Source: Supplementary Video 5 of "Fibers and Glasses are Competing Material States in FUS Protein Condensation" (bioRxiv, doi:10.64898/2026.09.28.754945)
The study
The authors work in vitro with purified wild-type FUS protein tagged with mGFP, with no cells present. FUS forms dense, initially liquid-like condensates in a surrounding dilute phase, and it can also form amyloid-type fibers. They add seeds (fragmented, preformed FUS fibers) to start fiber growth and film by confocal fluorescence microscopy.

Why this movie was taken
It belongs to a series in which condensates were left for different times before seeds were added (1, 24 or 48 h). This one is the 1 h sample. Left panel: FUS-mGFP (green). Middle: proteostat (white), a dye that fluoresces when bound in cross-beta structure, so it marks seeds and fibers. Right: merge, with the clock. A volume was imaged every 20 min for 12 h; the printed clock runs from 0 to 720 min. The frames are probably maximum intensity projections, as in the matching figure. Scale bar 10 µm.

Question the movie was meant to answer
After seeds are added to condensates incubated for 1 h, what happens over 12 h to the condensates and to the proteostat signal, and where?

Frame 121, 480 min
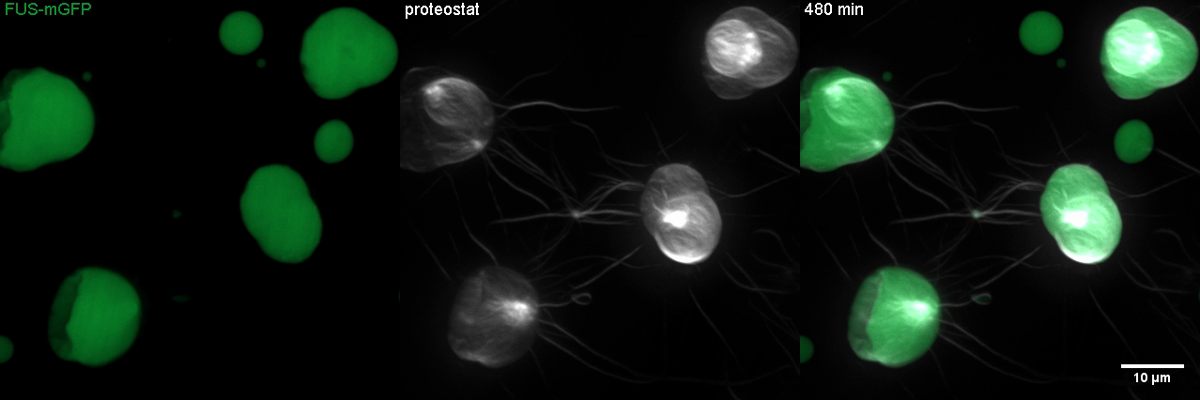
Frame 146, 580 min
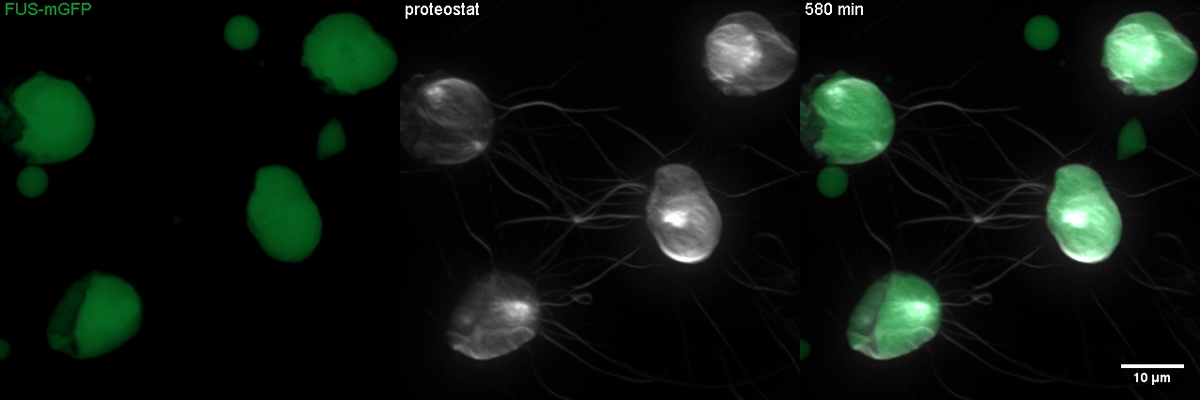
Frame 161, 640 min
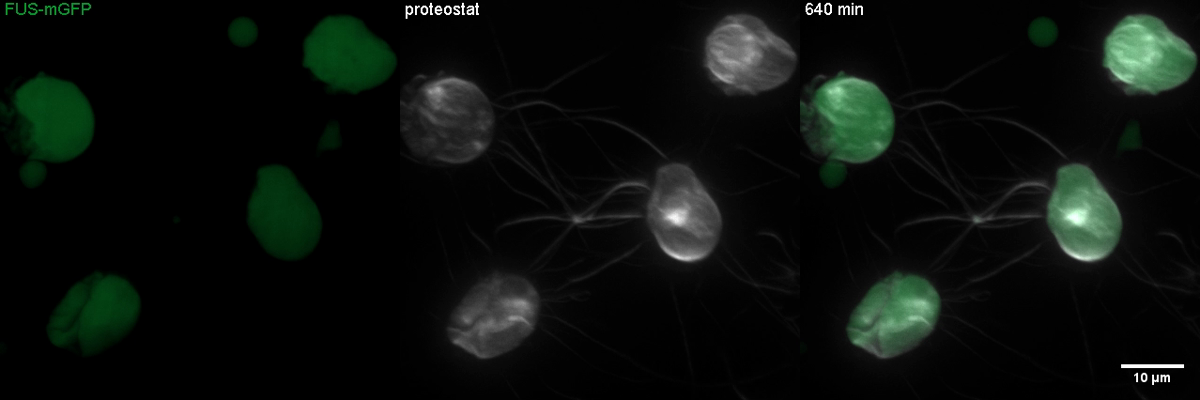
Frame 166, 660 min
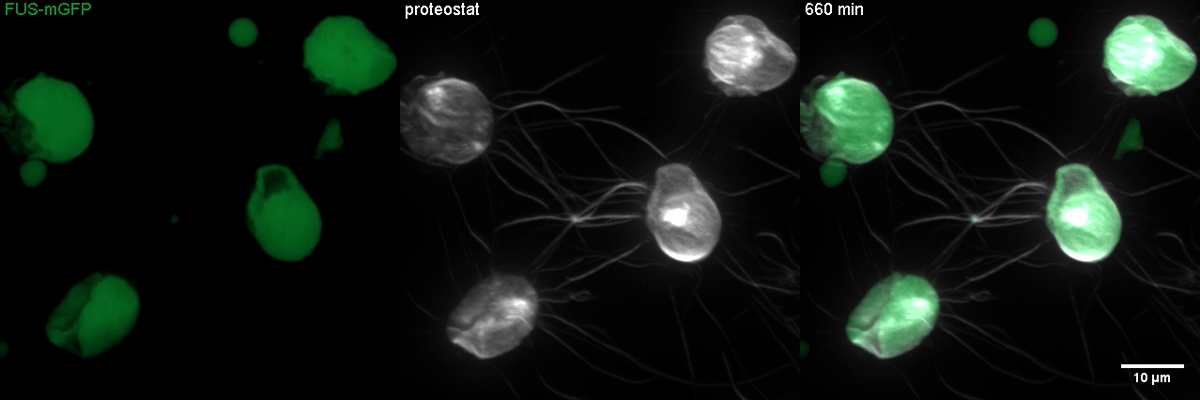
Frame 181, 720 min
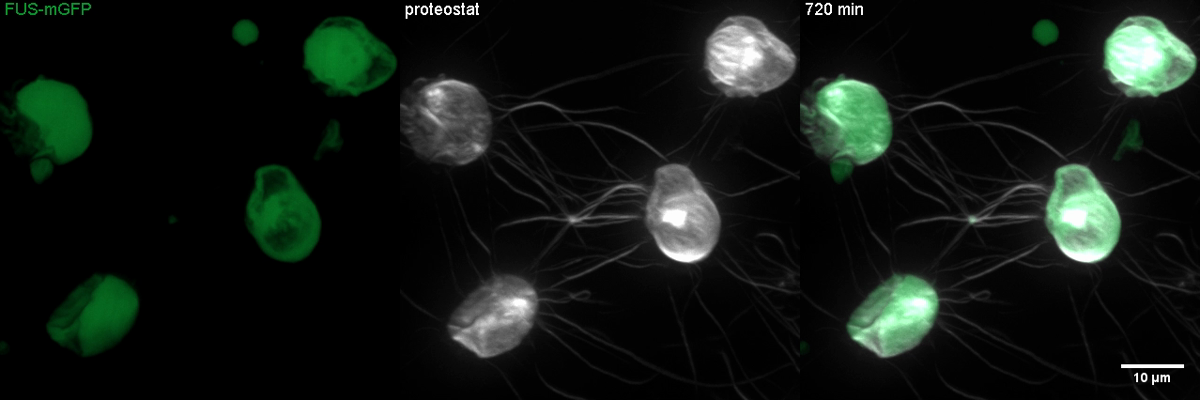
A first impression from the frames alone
Abrupt, rimmed cavities open inside stiffened condensates, as if the dense liquid cavitates under tension. Frames: the central fiber-poor lobe narrows and turns concave from about 520 to 620 min, with no cavity clearly visible. At 660 min it holds a nearly dark cavity bounded by a thin FUS-mGFP rim, with the proteostat outline almost unchanged. A second cavity follows in the fiber-dense lobe at 680 min, and one in the upper condensate at 700-720 min. Knowledge: drying drops with a stiff shell can first shrink or buckle and later form an internal void. Inference: FUS loss puts the retained liquid under negative pressure until dilute phase forms inside or breaks in. If so, a fiber-filled condensate behaves as a poroelastic shell and not as a passively dissolving drop. The dim 640 min image leaves the exact onset uncertain.

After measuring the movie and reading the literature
Dark holes open inside shrinking fiber-coated droplets
Droplets of the protein FUS wrapped in a fiber coat shrink for hours and then develop dark holes; in two of six openings measured the coat stopped shrinking as the hole appeared, and in one of these it clearly sprang back by about 2%, so a pull on the coat is possible but untested.

When seeds are added to young FUS condensates, a fiber coat forms on the seeded ones and protein drains away. The first reader saw dark, rimmed cavities open late and proposed cavitation under tension. No stress, stiffness or unprojected time series is available, so that mechanism is untested.

The cavities are real. In the central fiber-poor lobe, FUS relative to the neighbouring core is 0.87 at 620 min and 0.28 at 660, then near 0.30; dark area goes from none to 539 px in one step. The field brightens 1.64-fold at 660, probably because immersion water was restored (inference). That does not create the cavity: dark regions in the bottom condensate were resolved earlier, and two more cavities open later. Only one of the three is abrupt; one spreads over 40 min and one has a dim precursor. Hollowing also occurs in 2 of 5 other movies.

If the coat were under inward load, opening a cavity should stop contraction and let it relax. I registered coat texture for six openings. One gives a clean result: in Movie 2 the coat contracts 3.6-6.9% per 20 min from 440 to 520 min, expands 1.6% at 540 as a dark region opens, then holds within 0.3%. Even there, contraction was already slowing and the region was mostly edge-connected. A second, the central lobe here (+3.6%), coincides with the brightness change, and a false +3.2% elsewhere shows the noise. The other four go against the prediction: two coats were nearly still before their cavities went dark and did not recoil; two kept contracting while open at an edge. The lobe's small width gain is matched by a body row, so I withdraw it.

A loaded shell that dilute phase enters (0.42) and a shell that jams while its contents drain (0.40) are therefore about level. Strict cavitation is unproven: projections cannot separate internal nucleation from a breach and hide a cavity until its last cover dissolves.

The paper partly shows this. Its Fig. 1c mid-plane at 740 min has internal cavities; the text I read speaks of crumpled, compacted shapes. Figs. 2 and 3 and the Extended Data were not opened. The nearest paper opened reports a collapsible crust on aged FUS droplets. What is left as new is the time course of spontaneous hollowing and one recoil event. Unprojected stacks, with more coated condensates registered, would decide.

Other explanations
1. Jammed shell plus passive drainage, no stored tension. For: upper lobe and central body were nearly still before their cavities; Movie 2 was already slowing; 4 of 6 openings show no recoil. Against: the one 2% recoil in Movie 2. Likelihood 0.40, about level with the preferred explanation.
2. Subtypes of the preferred explanation: nucleation of a dilute pocket inside (true cavitation) versus a breach. For breach: bottom and left condensates and both Movie 2 openings connect to an edge in projection, wholly or mostly. For nucleation: the rim around the Movie 5 central lobe. Projection cannot decide. Nucleation about 0.08 within the 0.42.
3. Projection unmasking: a maximum projection hides a cavity until the last overlying dense layer goes, so 'abrupt' may date only that. For: the dim precursor in the upper lobe. 0.13 as the sole reason for abruptness.
4. Focus, immersion or z-range artefact: explains 640 dimming and 660 brightening, not the 680 and 720 cavities, Movie 2, or the mid-plane in Fig. 1c. Below 0.05.
5. Bleaching: would not make sharply bounded local holes. Below 0.02.

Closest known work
Nearest opened: PMC11288893. Aged FUS droplets have a solid beta-sheet crust that collapses when the liquid interior is aspirated. Same: FUS, solid shell, removable interior, collapse. Different: external suction on a month-old droplet. Left as new: spontaneous hollowing of seeded condensates timed over hours, already pictured at its end point in the source's Fig. 1c, plus one case of arrest with a 2% recoil.
Abstracts only, not opened: PMC11892344, evaporating graphene-oxide drops buckle, then shrink at constant shell shape; PMC12138862, buckling of colloidal supraparticles; PMC12594852, FUS-ERG/DNA hollow co-condensates; PMC10533390, hnRNPA1 fibrils at the condensate interface (opening failed, call limit).

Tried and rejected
Focus or brightness artefact as the whole cause: rejected. 'All cavities are abrupt': rejected, 1 of 3 here is one-step. 'Openings cause recoil' as a rule: rejected, 1 clean of 6. Lobe width as recoil evidence: withdrawn, a body row widened as much. GFP outline area with a relative threshold is biased as GFP fades, so proteostat texture registration was used. Movie 3 area regain (2455, 2686, 2834 px) not used: its threshold follows falling brightness. The first lobe ROI and central crops missed or cut the lobe; replaced in checks.

